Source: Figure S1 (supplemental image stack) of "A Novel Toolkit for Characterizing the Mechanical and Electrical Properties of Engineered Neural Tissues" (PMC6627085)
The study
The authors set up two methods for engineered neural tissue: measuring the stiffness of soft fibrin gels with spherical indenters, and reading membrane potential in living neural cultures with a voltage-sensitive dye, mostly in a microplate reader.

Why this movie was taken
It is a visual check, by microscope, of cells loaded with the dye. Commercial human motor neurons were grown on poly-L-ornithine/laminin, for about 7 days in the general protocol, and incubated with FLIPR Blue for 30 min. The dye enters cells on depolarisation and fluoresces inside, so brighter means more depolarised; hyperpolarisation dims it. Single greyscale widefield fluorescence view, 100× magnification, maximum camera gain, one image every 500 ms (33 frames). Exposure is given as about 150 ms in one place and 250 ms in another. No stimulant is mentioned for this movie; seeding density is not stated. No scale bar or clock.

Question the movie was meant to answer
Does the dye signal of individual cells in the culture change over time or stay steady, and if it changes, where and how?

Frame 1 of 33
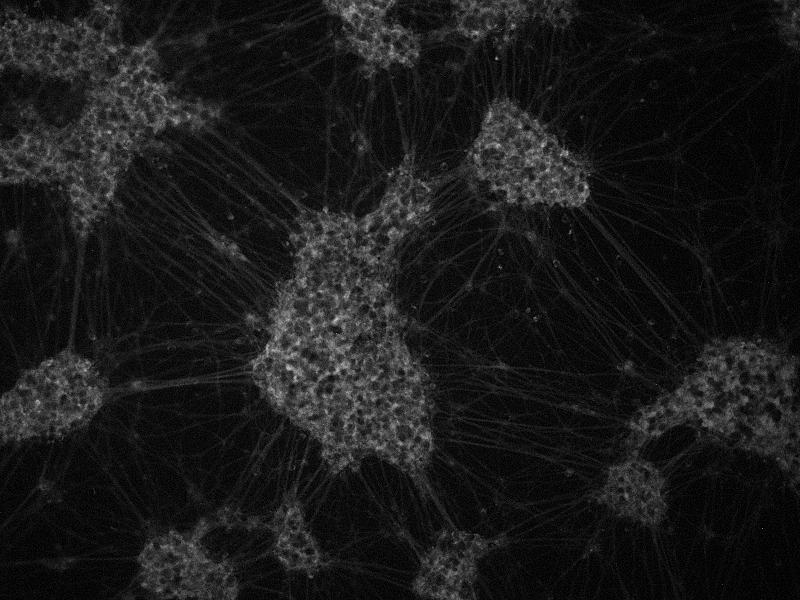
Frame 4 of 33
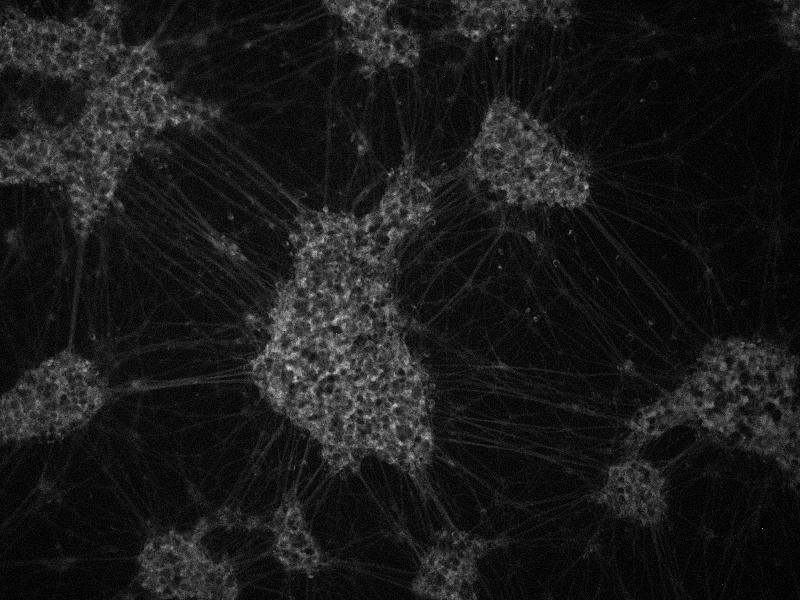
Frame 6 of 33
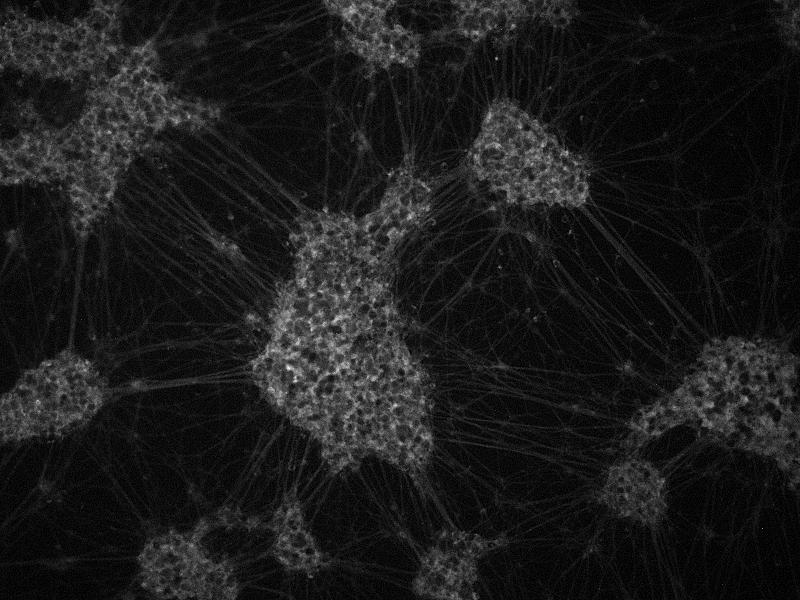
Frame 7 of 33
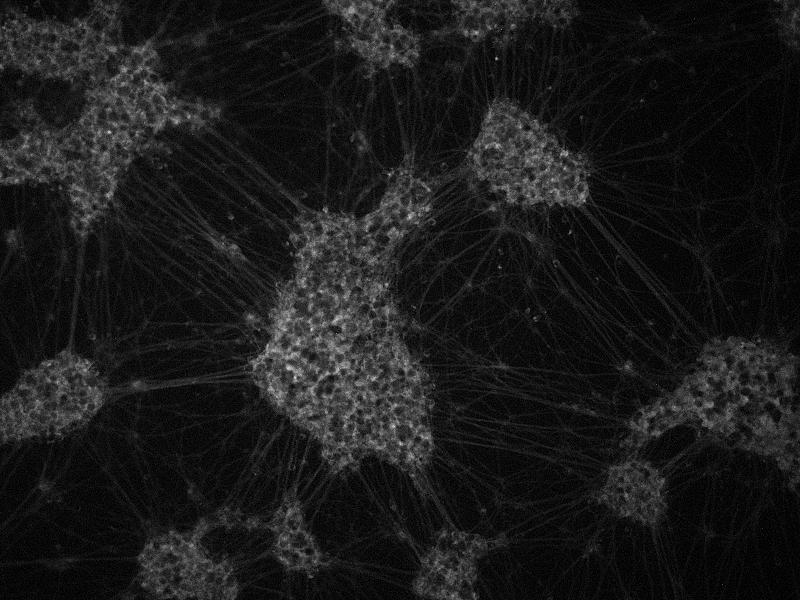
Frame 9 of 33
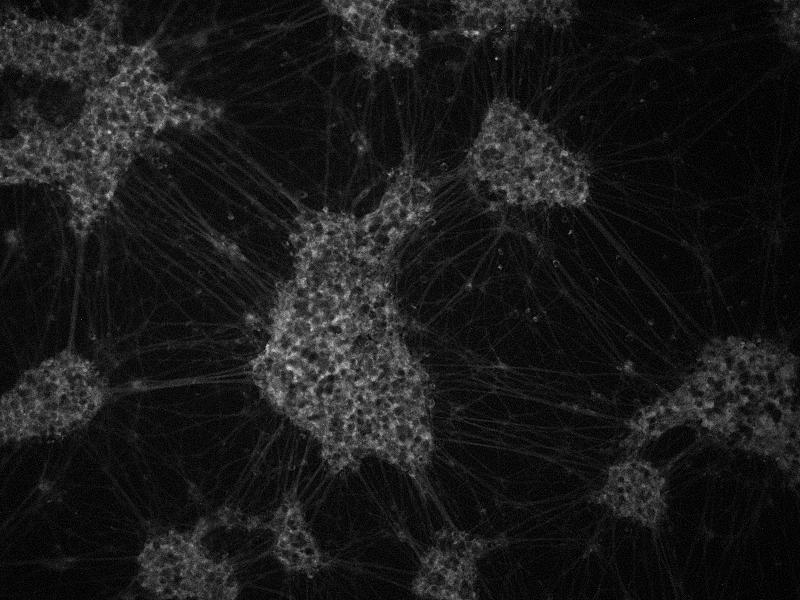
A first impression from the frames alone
The stored frames appear to be reshuffled blocks of the true recording. Slow sideways drift and the cell-by-cell brightness pattern place the images as 26, 32, 33, 1-5, 27-31, 6-25. Frame 27 continues frame 5, frame 31 leads into frame 6, frame 26 pairs with 32, and 33 leads into 1. Whole contiguous runs are displaced, as a file-sorting or export error would do. In stored order, the central cluster seems to collapse by about a fifth at frame 26 and then recover, which could be read as network hyperpolarisation. In inferred order that event disappears. Any rate, rhythm or recovery measured across these joins is invalid. The cause of the reshuffle is unknown.

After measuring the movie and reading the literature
The neuron movie's frames are out of order
Slow image drift and the brightness of nerve-cell clusters both show that this one 33-frame movie, as decoded here, has blocks of frames out of sequence, so its sudden dimming at frame 26 is a splice and not a nerve-network event.

Two things could not be tested: there are no acquisition time stamps and no second movie. The case rests on the pixels of one file.

The movie was offered as evidence that dye-loaded human motor neurons fire on their own. As stored, the central cluster loses 17.7% of its brightness between frames 25 and 26, and 9 of 10 clusters dim together. That would be a striking network-wide hyperpolarisation. It is almost certainly a splice.

The culture creeps across the camera by fractions of a pixel. Measured on neurites away from clusters, stored order jumps 0.23 px at 25/26 against a step spread of 0.009 px, and jumps again at 26/27 and 31/32. In the order 26, 32, 33, 1-5, 27-31, 6-25 the creep is nearly monotonic (rho -0.99 against -0.09). The break at 5/6 is only about 2 SDs in drift and rests on brightness.

Brightness patterns agree. The joins 26-32, 5-27 and 31-6 beat the stored breaks they replace in 12 of 12 image tiles, the whole order ranks first of 2,880 block arrangements in 10 of 12 tiles and second in 2, and 10 of 10 clusters become smoother. The same kind of score restored deliberately cut pieces of run 6-25 in 200 of 200 trials; a simpler distance score managed only 79 of 200 and is not relied on alone.

The weak part is the opening. Joins 32-33 and 33-1 average 0.39-0.40, against 0.64-0.67 for the others, and swapping 26 with 32 scores almost as well. Drift alone often prefers such swaps. A missing frame there is possible.

Once re-ordered, the frame-26 collapse disappears and separate, out-of-phase cluster waves remain. Activity is plausible; timing read across the breaks is wrong.

The direction of time is open. Eight of 10 clusters rise slowly and fall sharply, whereas Fairless and colleagues describe a quick rise and slower decay for this dye. That hints the stack may also be reversed. But two clusters disagree, run 27-31 does not show it (4 of 10), and the overall brightening tracks improving focus. I put reversal near even odds.

The paper reports no trace from this stack and, in the passages read, no order problem. Its quantified voltage results are plate-reader averages, so they are unaffected. Whether authors, export or decoding caused the shuffle is untested. This is a file fault, useful to anyone re-analysing the movie, not a biological finding.

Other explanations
Stored order is true and the network hyperpolarised at frame 26 (about 1%). For: 9 of 10 clusters dim at 25/26. Against: neurites also jump 0.23 px there, about 25 step SDs, and frame 26 matches frame 32 better than frame 25 in 12 of 12 tiles.

Stage or focus jolt that relaxed (about 1%). For: it could make drift jump, and focus does vary with brightness (rho 0.78). Against: it would not bring 10 of 10 clusters to matching points of their own cycles at the proposed joins.

Recurring oscillation makes distant frames look alike (under 1%). Against: clusters differ in period and phase, and drift does not recur.

Two recordings spliced (under 1%). Against: the blocks interleave into one near-monotonic drift.

Decoder error here rather than in the published file: cannot be excluded; it is a version of the leading explanation, with the same consequence for this movie but no fault of the authors.

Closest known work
PMC3596405 (Fairless 2013, opened by passages) is the nearest. Same: FLIPR-type membrane-potential dye in cultured neurons, with spontaneous oscillations. Differs: isolated hippocampal and other rodent-type cultures rather than clustered human motor neurons; typically a quick rise and slower decay; nothing in the passages read on frame order.

PMC6627085 (source, opened): uses the stack as visual proof of activity; no order problem or trace reported.

PMC3010988 (not opened, title and opening only): isolated neuronal clusters show collective oscillation.

Searches on misordered frames, image ordering and movie errata gave no comparable case among the hits. What is left as new is only a fault in this one file, not biology.

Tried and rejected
Brightness distance as the only score: control 79 of 200. Unconstrained shortest path: ambiguous inside run 6-25. Single clusters alone: proposed ranks 2-767 of 2,880. Drift alone: cannot settle 26/32/33 or the direction of 27-31. Alphabetical file-name sorting: I found no numbering that gives the whole order (inference). Duplicate frames: none. Firm oscillation period: 33 frames are too few, and autocorrelation peaks are low (0.17-0.51). Bleaching as an arrow of time: confounded by focus.

